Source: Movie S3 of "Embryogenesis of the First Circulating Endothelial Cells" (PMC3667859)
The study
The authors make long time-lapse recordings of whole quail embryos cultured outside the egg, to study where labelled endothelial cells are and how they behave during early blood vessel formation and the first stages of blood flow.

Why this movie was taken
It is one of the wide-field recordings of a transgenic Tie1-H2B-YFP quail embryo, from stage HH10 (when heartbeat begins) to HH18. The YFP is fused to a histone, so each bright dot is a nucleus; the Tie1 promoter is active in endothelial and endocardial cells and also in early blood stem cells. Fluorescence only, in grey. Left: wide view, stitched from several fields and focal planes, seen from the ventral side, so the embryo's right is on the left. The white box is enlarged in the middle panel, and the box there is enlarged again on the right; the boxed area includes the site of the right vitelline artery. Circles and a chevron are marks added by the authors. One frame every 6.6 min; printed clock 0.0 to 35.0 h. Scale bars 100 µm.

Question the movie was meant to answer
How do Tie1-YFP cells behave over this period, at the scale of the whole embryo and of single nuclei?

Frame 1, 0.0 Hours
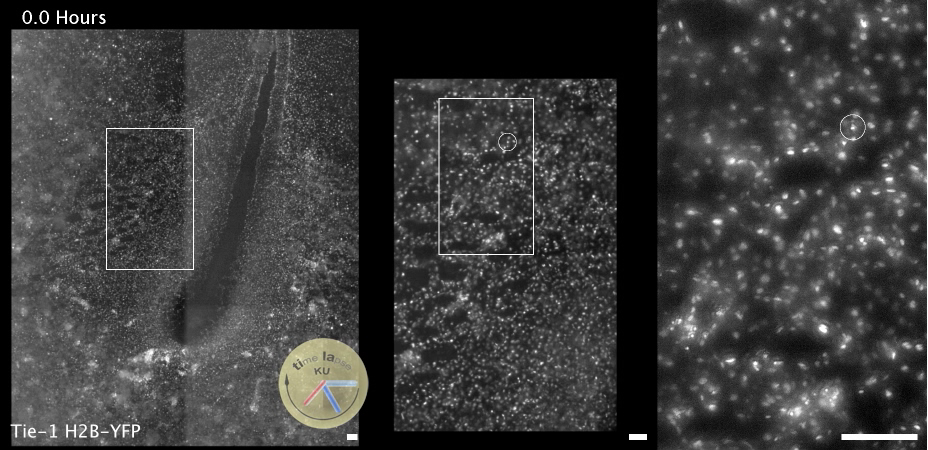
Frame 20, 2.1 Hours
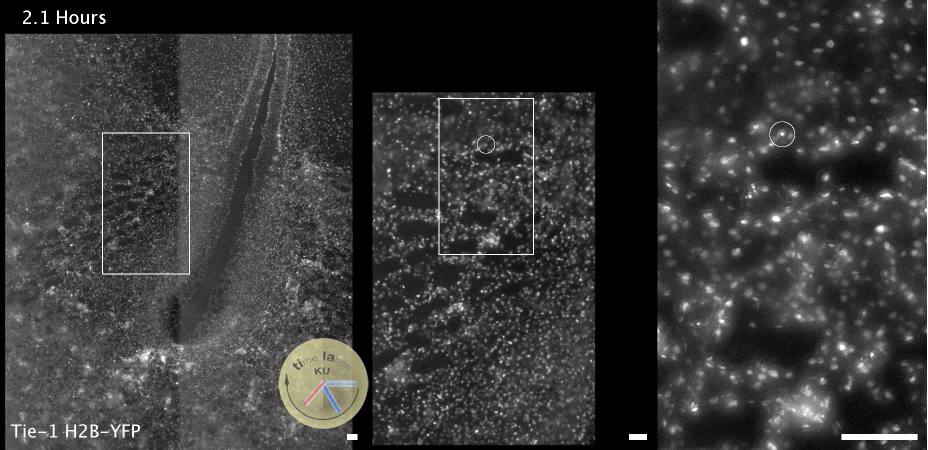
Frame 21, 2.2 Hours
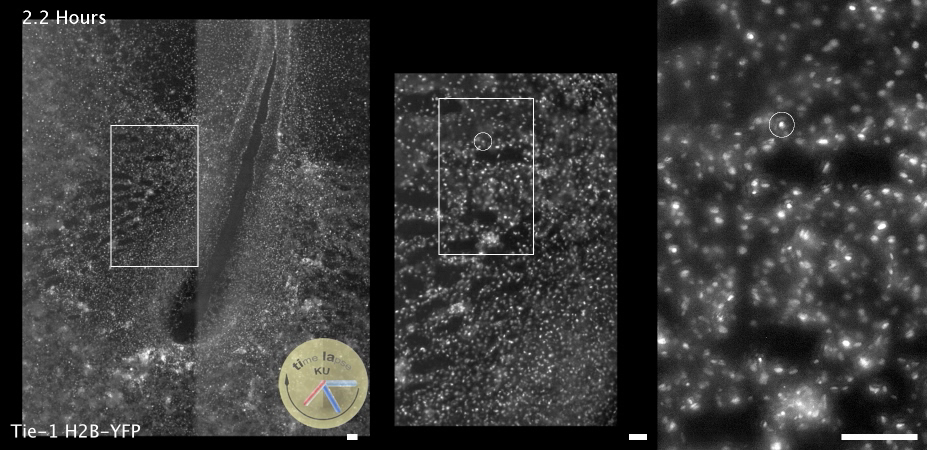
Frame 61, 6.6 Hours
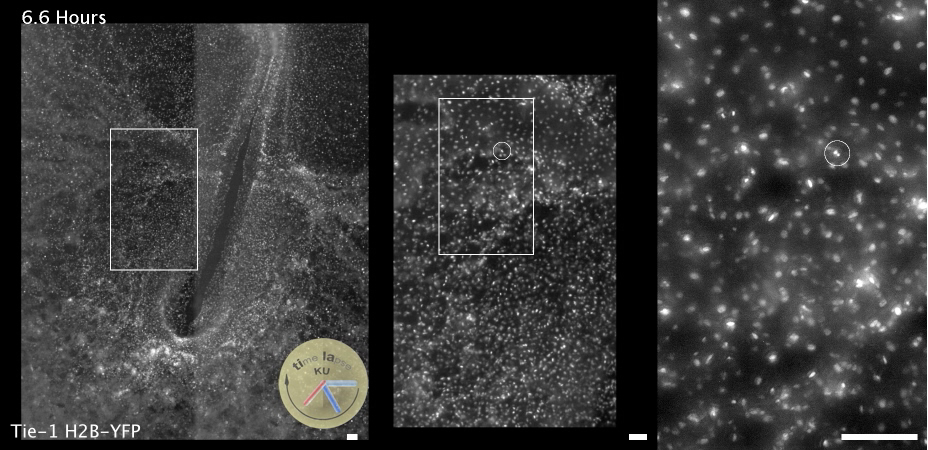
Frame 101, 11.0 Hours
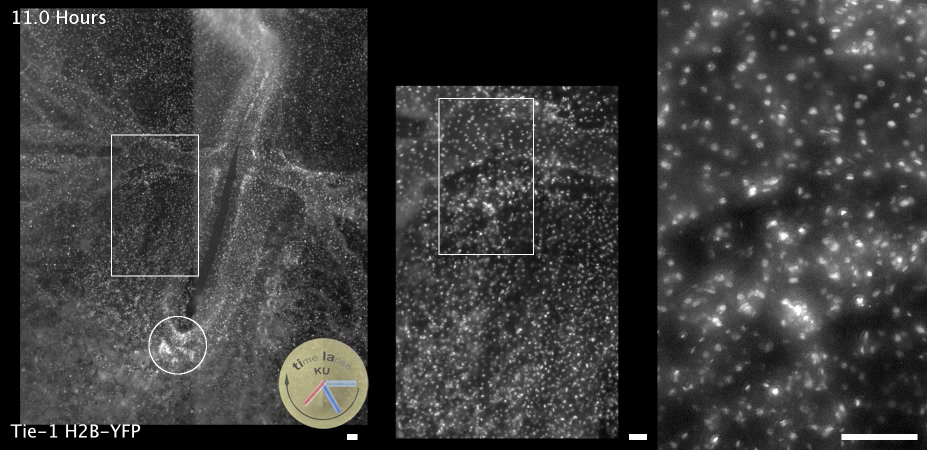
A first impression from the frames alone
The artery's posterior edge forms where one early avascular island stood, about 13 h ahead. Seen: a dark island present at 0 h lengthens by 2 h, is bridged and shrinks to a small lateral remnant by 6.6 h. It then reopens from that remnant at nearly the same place in the enlargement (6.9–8.9 h) and extends into the cleft that becomes the trunk's straight posterior border by about 14–15 h. Inference: the arterial boundary may be inherited from a specific persistent gap in the plexus, with fusion erasing other islands but not this one. Matrix, a tissue fold or reduced adhesion there could preserve it. The notes describe the cleft opening before the trunk, but not that a single early island could predict the edge.

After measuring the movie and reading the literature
One lasting vessel-free gap joins an artery's edge
In one quail embryo, a small vessel-free gap in the early vessel network stayed open for about ten hours and ended up in one short stretch of the back edge of the right yolk-sac artery, but most of that edge traced back to other tissue.

As the right vitelline artery forms, a fine plexus of endothelial channels becomes one broad trunk. The first reader proposed that its rear edge is inherited from one vessel-free island present about 13 h earlier.

The tests that went against this come first. Traced back from 14.7 h, only 8-9% of the full border reaches an early gap, no more than many lines displaced behind it. The lateral part of the cleft opened in tissue that held nuclei, and the medial part came from dense plexus. After 9.9 h the gap is no longer reliably the darkest place. Movie S2 and the left artery's posterior border show no clear repeat.

The island itself is real. It is there at the first frame, lengthens, and is split by a bridge of nuclei at about 2 h. Its medial half then fills while the lateral half stays open. Followed with tissue motion, the gap is in the darkest 2% of the view in 93% of frames to 9.9 h. None of 264 random starts did as well, and it outlasted the 14 other dark areas traced from the first frame. So the lateral part did not close and reopen; it shrank, then lengthened after about 8 h. By 13-15 h the joined cleft crosses the enlargement. Of 13 gaps in the wider panel at 2.1 h, two end within 6 pixels of the border, and these are the two halves of this island.

The claim kept is therefore small: one island, at one border, in one embryo, lasts unusually long and joins a short stretch of the edge. Why it lasts is untested, because there is no matrix, flow or lumen label. A simple rule by side fails: both islands in front filled early, but eight of nine well behind were no longer dark by 10.4 h.

The source passages and Fig. 3 mention the artery's morphogenesis but not islands. The process is known: in the same transgenic line vitelline arteries form by coalescence of smaller segments, and in chick membrane capillaries coalesce around tissue islands. The contrast left is that the quail paper says avascular areas disappear and re-form elsewhere, whereas this one persisted.

Limits: focal planes are combined, scale bars disagree between panels, sharpness dips as the gap lengthens, and the flow estimate may partly follow the gap. Best reading: a long-lived island caught at the limit of a coalescing trunk, with pre-patterning possible but not shown.

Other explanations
(1) A privileged, pre-patterned boundary. For: most persistent gap in view, and its two halves are the only 2 of 13 gaps that end within 6 px of the border. Against: about 8-9% of the full border derives from early gaps, no more than displaced lines; not seen in S2 or the left posterior border; cause untested. About 0.2.
(2) Coincidence: among many gaps one lies by chance where the edge forms. For: no enrichment over the whole border; n=1. Against: persistence exceeds 264 random starts. About 0.15.
(3) Registration, focus or projection artefact. Against: followed with measured frame-to-frame motion; mean and sharpness steady when the medial half fills at frames 45-60. For: lateral minimum steps 0.26 to 0.37 at frames 74-75, with lower sharpness, just as the gap lengthens; planes are combined, so nuclei over a gap may lie in another layer. About 0.05.
Caveat: the flow can lock onto the dark gap, so follower and advection are not independent; the small forward-backward error tests only numerical consistency.

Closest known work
Nearest: PMC2939056 (opened): same transgenic quail; vitelline arteries form by self-assembly and by coalescence or fusion of smaller segments; Video S5 legend: avascular areas 'disappear and re-form at other locations' (HH9-12). Left as new: one island that instead lasted about 9.9 h and joined an artery's edge, in one embryo.
PMC8669669 (opened at passages): chick CAM, capillaries coalesce around tissue islands, internal pillars eliminated. Same process; the passages read do not say an island becomes the border.
PMC2911408 (opened at passages): tissue islands in chick CAM vessels elongate and align with the dominant streamline. Different tissue and stage.
PMC7478591 (opened at passages): quail yolk-sac remodelling model with avascular regions as agents.
PMC4138559 (opened at passages): review; flow-dependent migration and fusion widen the mouse yolk-sac vitelline artery.
PMC10706262 (abstract only): zebrafish pillars and meshes tracked back.

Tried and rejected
Closure and re-formation of the lateral remnant: not seen. Border inherited as a whole from one island: came out against. Survival by side (front lost, back kept): came out against. Sole survivor: another gap, 48 px behind the border, stayed dark to frame 135. Brightness or focus step at frames 51-53: no matching step. Left-island tracking at low resolution: failed, points slid to the gap's end or out of view. Not possible here: matrix, flow, lumen or layer tests, and more embryos at this resolution.

